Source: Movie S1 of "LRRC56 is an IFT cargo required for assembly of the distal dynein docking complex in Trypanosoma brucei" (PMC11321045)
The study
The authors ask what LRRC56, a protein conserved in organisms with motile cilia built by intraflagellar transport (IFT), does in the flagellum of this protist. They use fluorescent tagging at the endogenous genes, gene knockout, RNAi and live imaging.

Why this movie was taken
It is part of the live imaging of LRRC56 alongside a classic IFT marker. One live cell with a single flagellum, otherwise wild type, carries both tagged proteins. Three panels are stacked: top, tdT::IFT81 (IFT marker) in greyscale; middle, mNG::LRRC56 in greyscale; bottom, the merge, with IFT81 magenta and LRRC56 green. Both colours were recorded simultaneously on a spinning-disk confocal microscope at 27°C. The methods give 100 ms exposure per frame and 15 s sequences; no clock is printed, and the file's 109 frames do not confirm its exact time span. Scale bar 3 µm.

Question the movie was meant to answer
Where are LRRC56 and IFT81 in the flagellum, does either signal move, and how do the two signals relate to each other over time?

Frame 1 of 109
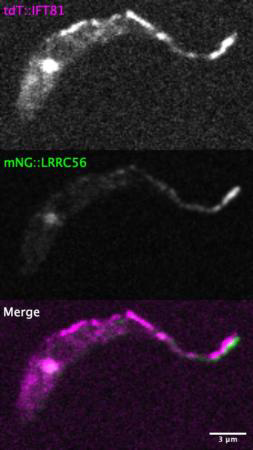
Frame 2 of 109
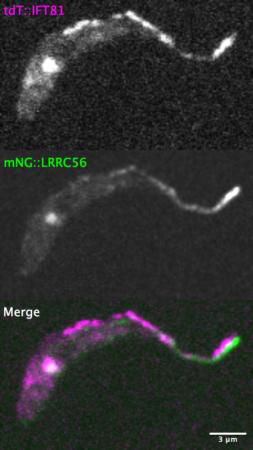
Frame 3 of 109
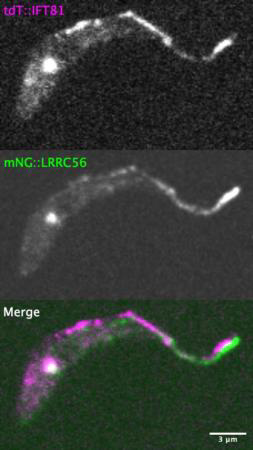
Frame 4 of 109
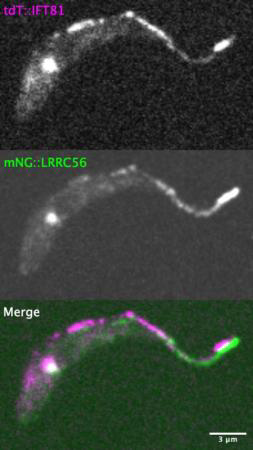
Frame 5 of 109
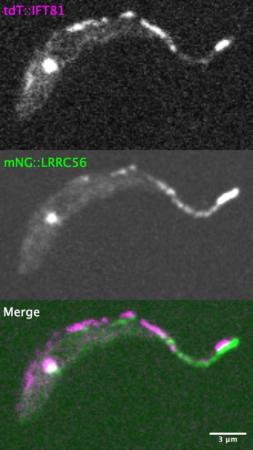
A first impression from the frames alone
LRRC56 is held in a persistent distal domain while IFT81 trains come and go. Seen: the patch is the strongest flagellar LRRC56 signal throughout, has a fairly abrupt rear edge, and outlasts several IFT81 arrivals. Established: LRRC56 has been linked to dynein arm assembly. Inference: IFT may deliver LRRC56 that is then retained on a distal or immature axoneme segment, perhaps where dynein arms or their docking factors are still being added. In a single-flagellum cell this could mean the flagellum is still maturing. The signal is at the display ceiling, so turnover cannot be judged.

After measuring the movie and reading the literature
Dynein-docking helper stays concentrated at the flagellum's far end
In both of the two recorded trypanosome cells, the protein LRRC56 stays concentrated in roughly the last two micrometres of the flagellum while transport trains keep arriving, which largely matches what the paper already says about young flagella and does not show how fast the protein there is exchanged.

Two limits come first. Nothing here can tell whether LRRC56 is held in the patch or merely exchanges there, because the patch is clipped and there is no FRAP. And in the second cell LRRC56 just behind the patch does not follow IFT81 beyond chance (r = 0.26, limit 0.28).

The patch itself is real in 2 of 2 cells and in 109 of 109 frames of each. In the unclipped first frame it is about 1.6 µm long in this cell and 4.7 times brighter than the shaft; the second cell gives 5.1 times. Its rear edge is fairly sharp, near the resolution limit, but it shifts: it moves back once, when a large train arrives near frame 25. Later shortening may only be bleaching.

The contrast with IFT81 is softer than first described. Trains arrive repeatedly, but once the camera offset is allowed for, IFT81 also keeps a tip pool above the shaft in 105 of 109 frames here. The pool is weaker in the second cell (77 of 109).

LRRC56 and IFT81 fluctuate together at the same place in 7 of 8 flagellar stretches. That fits transport by trains, but leakage of the red dye into green is bounded only at 0.32 here and 0.12 in the second movie, so it may supply part of the correlation. It cannot make the patch.

The paper already gives most of the interpretation: distal concentration, moving and arrested LRRC56, drop-off, young flagella chosen because they still contain it, and loss from the flagellum when the distal docking complex is depleted. These supply the cause; the movie does not. The docking complex spans the distal half, so it cannot alone set a boundary about two micrometres from the tip, and LRRC56 was detergent-soluble earlier.

One lead remains. LRRC56 reaches about 0.3 µm past the IFT81 pool in this cell and 0.4-0.6 µm in the other in frame 1, under four channel shifts. The paper's own merged kymograph shows the same order, without comment in its legend. Two cells and unmeasured local camera distortion keep this at about 17% as a distinct zone. Bead-registered, unclipped imaging, with bleaching of the patch alone, would decide it.

Verdict: a real pattern in both cells, largely in its own paper, with the mechanism partly supported by other experiments and untested in the movie.

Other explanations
1. Dynamic steady state: LRRC56 exchanges continually and only dwells at the IFT turnaround. For: an IFT81 pool within the patch (105/109 frames here) and the moving rear edge. Against: the patch is strong in Movie S2 although its IFT81 pool is weak (over twice the shaft in only 29/109 frames), and LRRC56 reaches beyond the pool. 35% as a substantial contributor; compatible with the main account.
2. Display clipping or scaling makes the patch. Against: present in unclipped frame 1 in 2 of 2 cells. 3% for its existence; about 60% for its flat, constant look.
3. Focus or geometry. Against: IFT81 in the same flagella has another profile, and two differently shaped cells agree. 5%.
4. Red-to-green leakage. For the patch 3%: in Movie S2 tip red falls 120 to 12 while green stays about 77-89. For part of the moving correlation 25%: regression slopes are often 0.15-0.3, and the leakage bound is only <= 0.32 here, <= 0.12 in Movie S2. Slopes above the bound (0.39-0.55 behind the patch here; up to 0.95 in Movie S2) argue that not all of it is leakage.

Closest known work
Nearest: PMC11321045 (opened; the source). Same: distal concentration, IFT delivery, stationary LRRC56, young flagella, dDC dependence. Left as new: only the measurements of the terminal patch (length, ratio, moving rear edge) and its reach beyond IFT81. Bonnefoy et al. 2018: not found in searches, known only as cited by the source (distal YFP::LRRC56 in growing flagella, IFT-dependent, detergent-soluble), so it may cover more. PMC11971395 (opened, passages): dDC about distal half, cites LRRC56 for dDC incorporation; no LRRC56 dynamics seen. PMC4361367 (opened, passages): Chlamydomonas ODA8/LRRC56 not localised by immunofluorescence, about half axoneme-associated. PMC8141408 (opened; no match for LRRC56). PMC8789290 (abstract only): ARMC2 enriched in growing Chlamydomonas flagella.

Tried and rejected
Patch intensity as turnover: rejected, clipped. Late shrinkage as loss: rejected, bleaching plus fixed ceiling. Disappearance of IFT81 from the tip around frames 10-22: mostly removed by correcting the channel offset. Whole-cell common mode as source of the LRRC56-IFT81 correlation: rejected for this movie, distant regions mostly near zero or negative (largest late value 0.29). Measurements against my reading: no significant correlation behind the patch in Movie S2; weak IFT81 pool there; leakage bound of 0.32 here too loose to exclude leakage.

